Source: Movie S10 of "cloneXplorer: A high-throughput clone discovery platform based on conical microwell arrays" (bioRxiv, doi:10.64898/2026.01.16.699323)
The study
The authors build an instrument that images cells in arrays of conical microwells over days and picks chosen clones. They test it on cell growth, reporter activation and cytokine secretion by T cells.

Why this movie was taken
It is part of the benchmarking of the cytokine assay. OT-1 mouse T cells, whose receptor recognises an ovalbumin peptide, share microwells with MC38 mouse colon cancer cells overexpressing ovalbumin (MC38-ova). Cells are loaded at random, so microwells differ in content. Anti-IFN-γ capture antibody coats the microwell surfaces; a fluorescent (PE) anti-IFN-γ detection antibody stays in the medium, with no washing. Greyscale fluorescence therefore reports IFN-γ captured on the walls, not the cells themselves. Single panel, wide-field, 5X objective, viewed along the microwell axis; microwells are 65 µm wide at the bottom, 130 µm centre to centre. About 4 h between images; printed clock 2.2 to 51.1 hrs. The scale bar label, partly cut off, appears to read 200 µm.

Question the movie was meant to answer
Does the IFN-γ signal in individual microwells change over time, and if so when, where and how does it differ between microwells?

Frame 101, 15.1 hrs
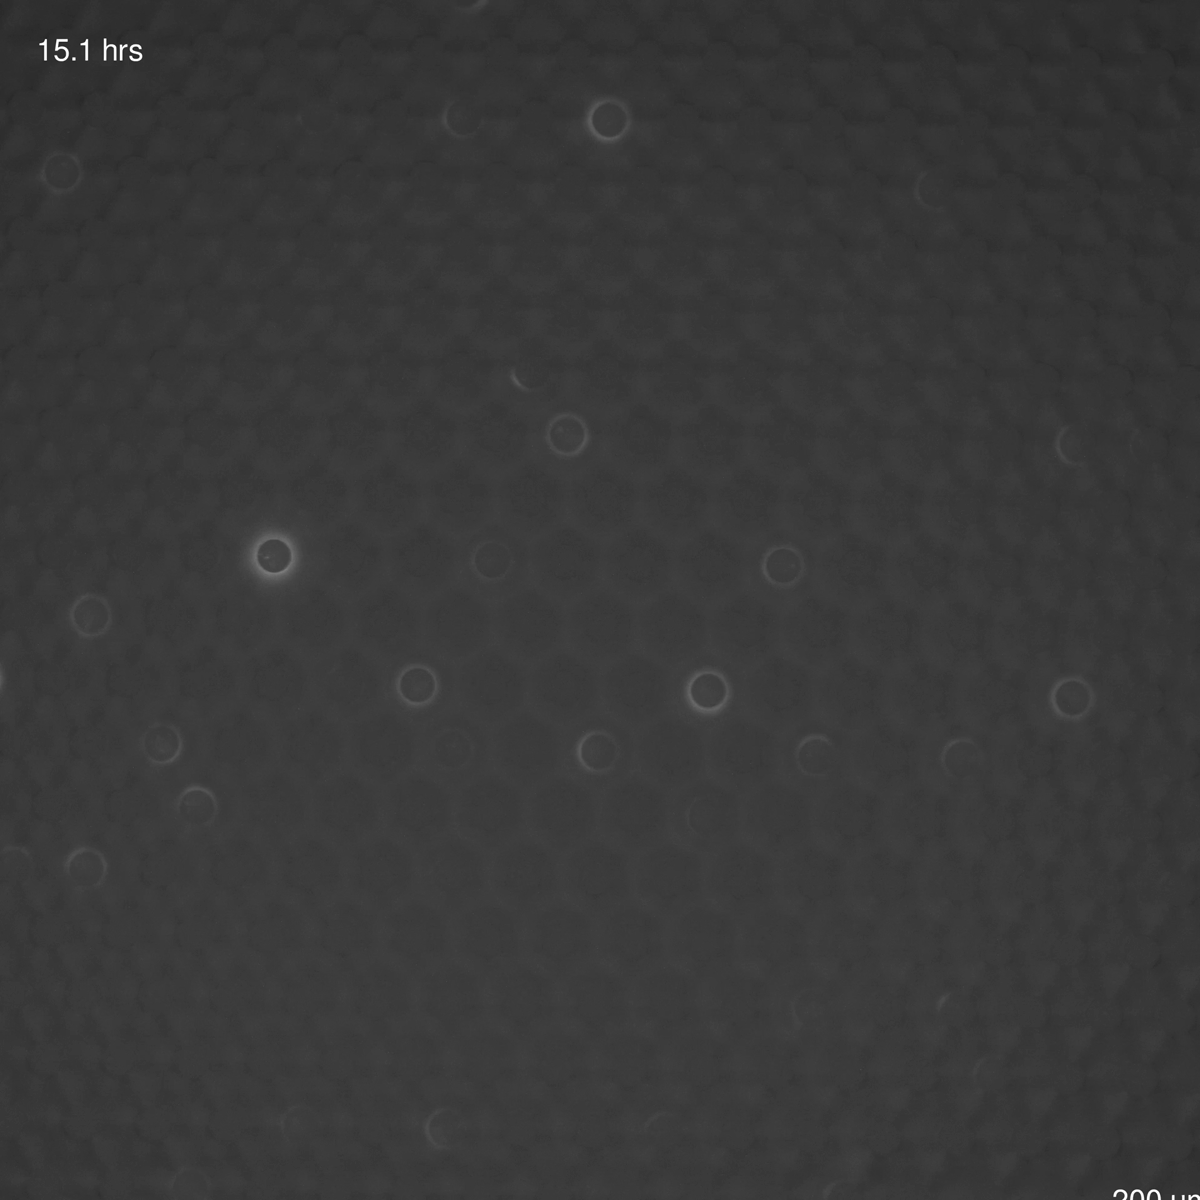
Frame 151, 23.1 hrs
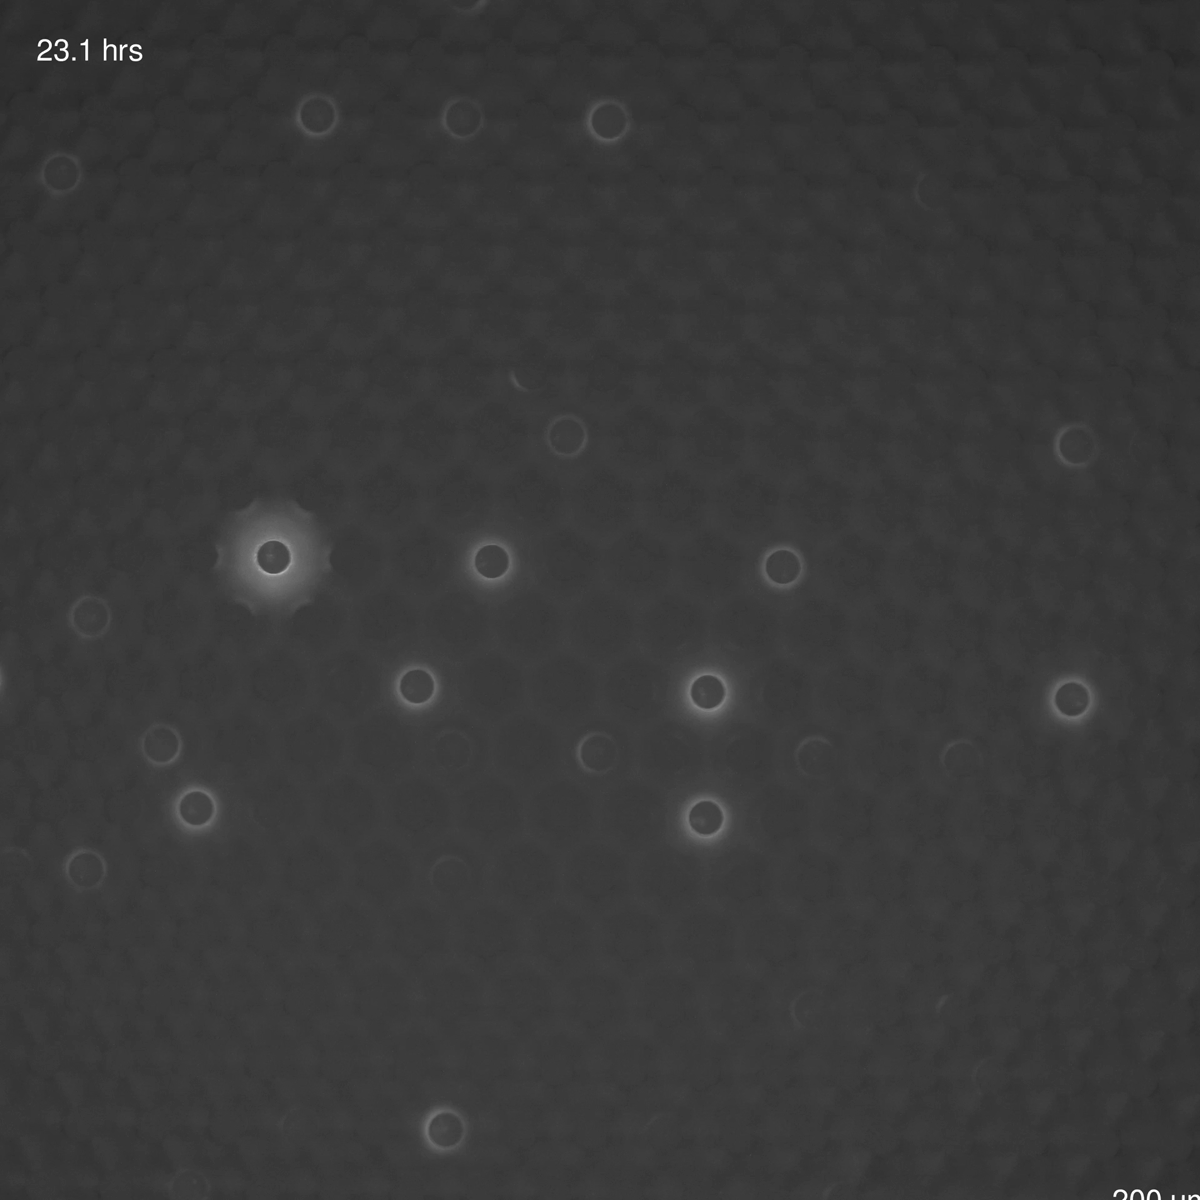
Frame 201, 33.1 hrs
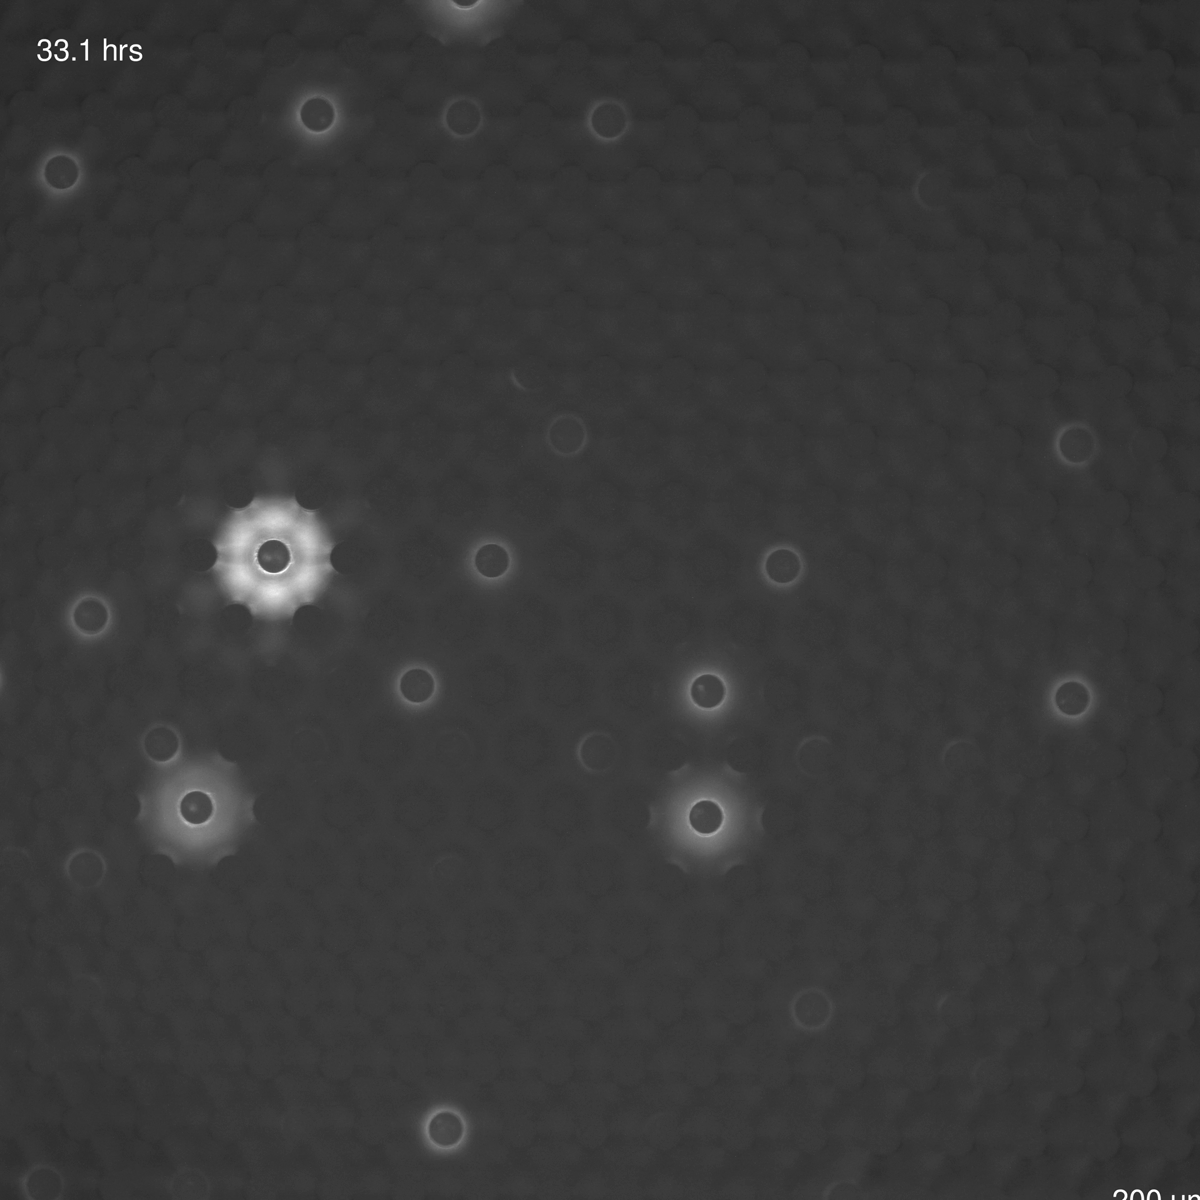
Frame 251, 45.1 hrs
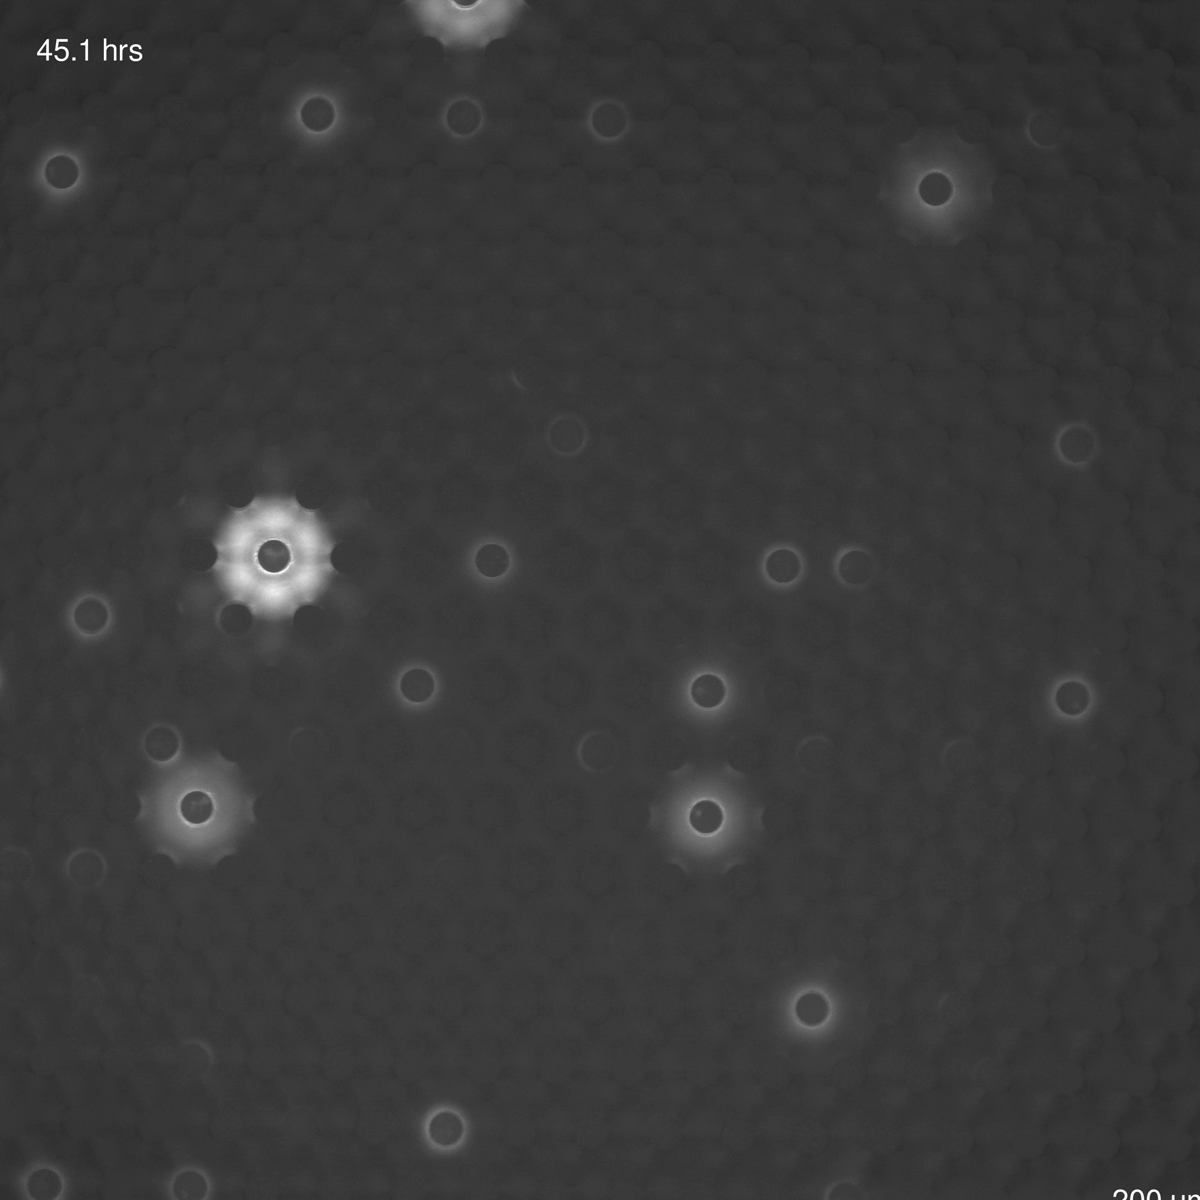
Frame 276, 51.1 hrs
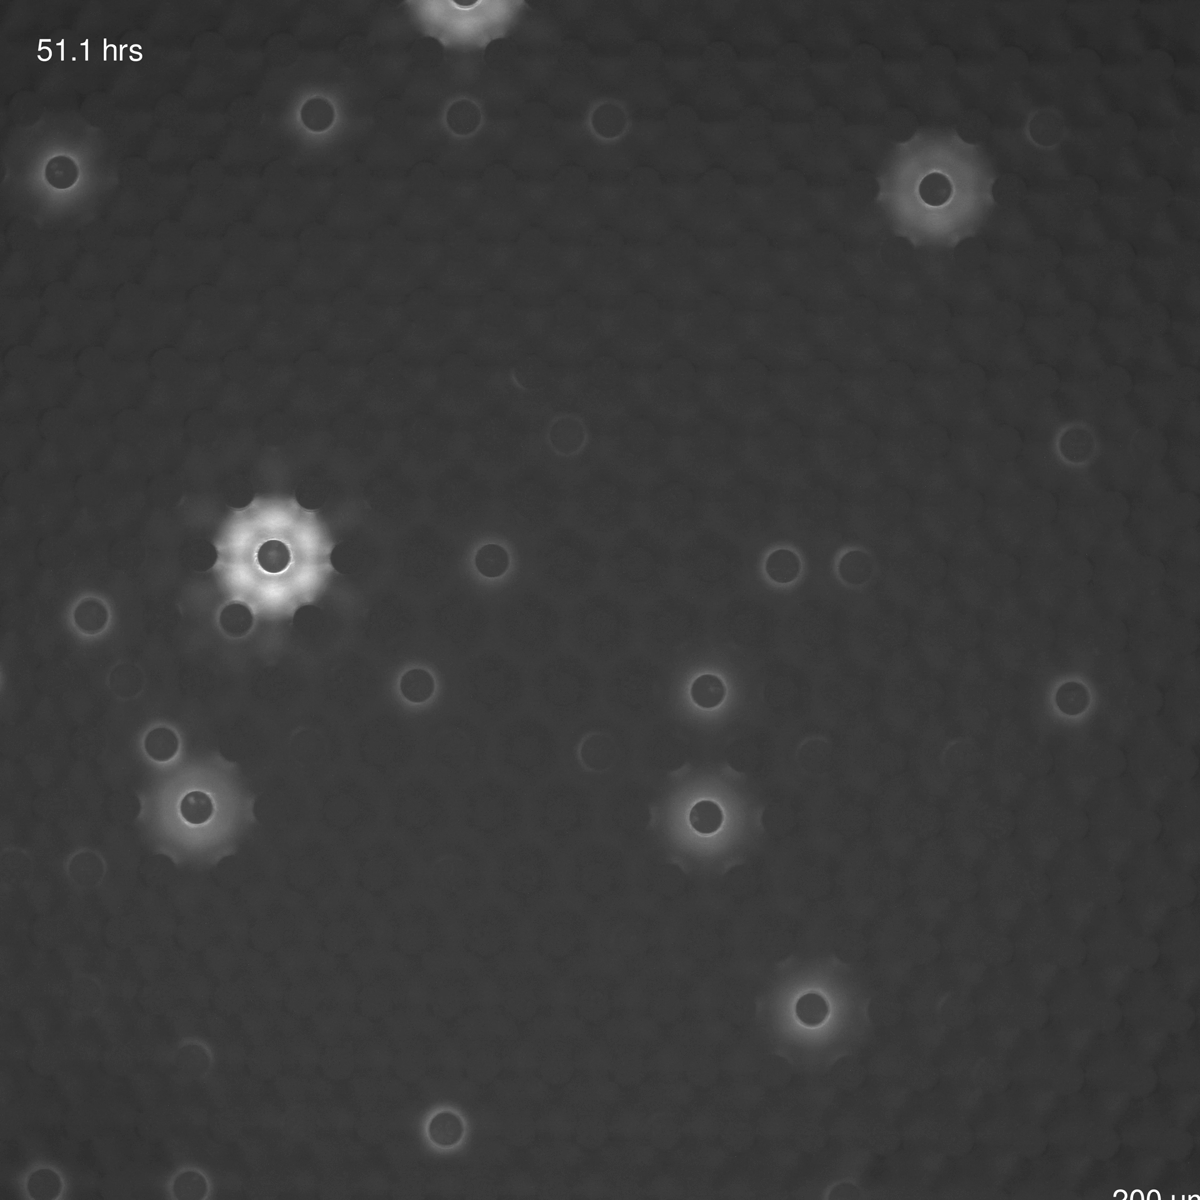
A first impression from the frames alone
A faint, nearly dormant well becomes a top secretor after more than 30 h. Seen: the well is a faint arc from 11 to 33.1 h, a complete ring at 39.1 h, haloed at 45.1 h, and its cone wall is filled by 51.1 h. It goes from ring to filled cone in about 12 h, while the earliest well took about 16 h including its lull. Early signal therefore did not predict late output. Inference: proliferation of a responding T-cell clone, a delayed productive contact, or IFN-γ-raised antigen display within the well (positive feedback) could give a threshold-like switch. A second weak ring in the lower right follows a milder version, so this may be a class of behaviour.

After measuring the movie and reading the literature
A barely lit T-cell microwell surges after day one
One microwell that showed only a faint trace of the immune signal IFN-γ for about a day climbed from 21st to 3rd of 26 signalling wells by 51 hours; late risers are common in the paper's plate-wide movie but rarely reach the top there (2 of the 40 brightest), and the cause could not be tested.

A mouse T cell that meets its antigen usually releases IFN-γ within hours. One microwell in this movie did so barely for a day and then became one of the brightest. Why it did so could not be tested: there is no cell channel for this field, no unfed control and no blocking experiment.

The observation holds. The ring signal at the upper-right well was 3.0 grey levels above background at 11 h, 2.8 at 27 h and 4.6 at 33 h, then 16, 40 and 55 at 39, 45 and 51 h. It rose from 21st of 26 wells at 27 h to 3rd at 51 h. Wells past their peak fade by 5-9% per image, so its flat stretch means little secretion, not exactly none. Images are registered and unsaturated there. Only 2 of 26 wells rise late and strongly; the other is in the lower right.

Three measurements narrow the claim. The rise is not unusually fast. Signal at 11 h did not predict final signal (rho 0.27, p=0.19), but signal at 27 h did (0.69). And in the plate-wide Movie 11, late risers are 69 of 399 spots with MC38-ova, yet only 2 of the 40 brightest. The exact weak-then-surge course fits 8 of 399.

OT-1 cells with MC38 lacking ovalbumin gave one spot and no late riser, so late surges in OT-1 cultures on this plate needed antigen. But T cells from ordinary B6 mice also gave rare late spots without ovalbumin, 13 of 14 with MC38.

Movie 11 prints 'Feed' at 26 h. Movie 10's background falls between 23 and 27 h, consistent with the same step. So the target's surge follows a medium change. Against feeding as the sole cause, 13 of 26 wells were fading afterwards, OT-1 cells without antigen stayed dark, and one quiet well surged before it, from 1.8 at 15 h to 16.6 at 19 h.

I favour ordinary asynchronous responding, at about 60%. The proposed positive feedback has no evidence here. The early arc may not belong to the cells that surged: the Methods treat asymmetric signal as spill from a neighbour. No brighter neighbour existed, though a later faint arc two wells away points back at the target.

Fig. 5d plots 1,052 traces with staggered onsets, and v1 reports a T cell starting at about 24 h. What is left as new is the described weak-then-surge course and its count. Counting positives to 24 h, as Fig. 5c does, would miss wells silent until then; whether it would flag this faint one is unknown. The deciding test is paired brightfield imaging with and without the feed.

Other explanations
1. Feed-triggered rise, or a cell moved in by the feed (about 30%). FOR: the feed falls just before; the peptide arm shows a second onset mode (46, 19, 17, 25, 39, 12 spots at 18, 22, 26, 32, 38, 44 h) and many late traces kink after 32 h; late WT spots follow it too. AGAINST: 13 of 26 Movie 10 wells were past their peak and fading at 33-39 h; the target rose strongly only after 33 h, at least 6 h later; OT-1 without antigen stayed dark; one quiet well surged before the feed. Not testable further: no unfed arm.
2. Proliferation of a responding T cell (a possible trigger within the main account). FOR: Fig. 6f shows a human responder expanding. Not testable here.
3. IFN-γ-raised antigen display on the tumour cells (about 5%). No evidence for it; late surges also occur with peptide-loaded BMDC (60 of 537).
4. Early arc was spill from elsewhere, so the well was simply silent before (about 20%; concerns the arc only). FOR: the Methods treat strong asymmetry as capture from an adjacent well. A faint arc at (1044,128), first above threshold at 45 h, points at 150 degrees, almost exactly towards the surging target (about 151 degrees from coordinates), so directional spill is plausible here. AGAINST: no brighter adjacent source was present at 11-33 h, and weak rings in general lean west (mean x component -0.52, n=22).
5. Focus, gain, saturation or splice artefact (<3%). No drift; other wells fade while the target rises.

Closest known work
Nearest: PMC12871585, v1 of the source paper (opened, passages). Same: a T cell in a conical microwell that starts IFN-γ secretion late (about 24 h, Fig. 6f) and, in Fig. 5d, staggered onsets. Left as new: the description of a weak early signal, a flat interval of about 16 h and then a surge, with its count (8 of 399 in the ova arm).
PMC5570329 (opened, passages): dynamic IFN-γ secretion by single NK cells in nanowells; rate and total vary. Differs: 6 h observation, NK cells.
PMC11254380 (opened, passages): droplet secretion dynamics of PBMCs after 1-24 h stimulation; secreting populations change with time. Differs: different cells at each time, no day-long trace of one well.
PMC4697143 (abstract only): continuous imaging of T-cell IFN-γ and IL-2 on an antibody chip; late risers not checked.
PMC4288473 (abstract only): CAR T cells in nanowells; function depends on tumour density.
Ten searches of PMC titles and abstracts found no description of the weak-then-surge pattern; that is a limited search.

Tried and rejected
Splice, drift and saturation: rejected. First ring-minus-centre detector: picked up reflections around bright wells and debris (147 hits); replaced by lattice-fitted microwells with a neighbour-dominance rule (26 sources). Spill from an adjacent brighter well into the target: none seen, but a second-neighbour arc does point at the target. Arc as a vignetting effect towards the field centre: weak (mean cosine 0.27, 14 of 22 positive). Surge uniquely fast: rejected. Late risers as typical top secretors: rejected in Movie 11 (2 of 40, 1 of 55 and 3 of 54 of the top tenth in the ova, MC38+peptide and BMDC+peptide arms). Cell content from Movie 9: no IFN-γ channel, no match to this field established. Limits of Movie 11: about one pixel per microwell, merged spots in dense arms, display compressed near 120 grey levels.

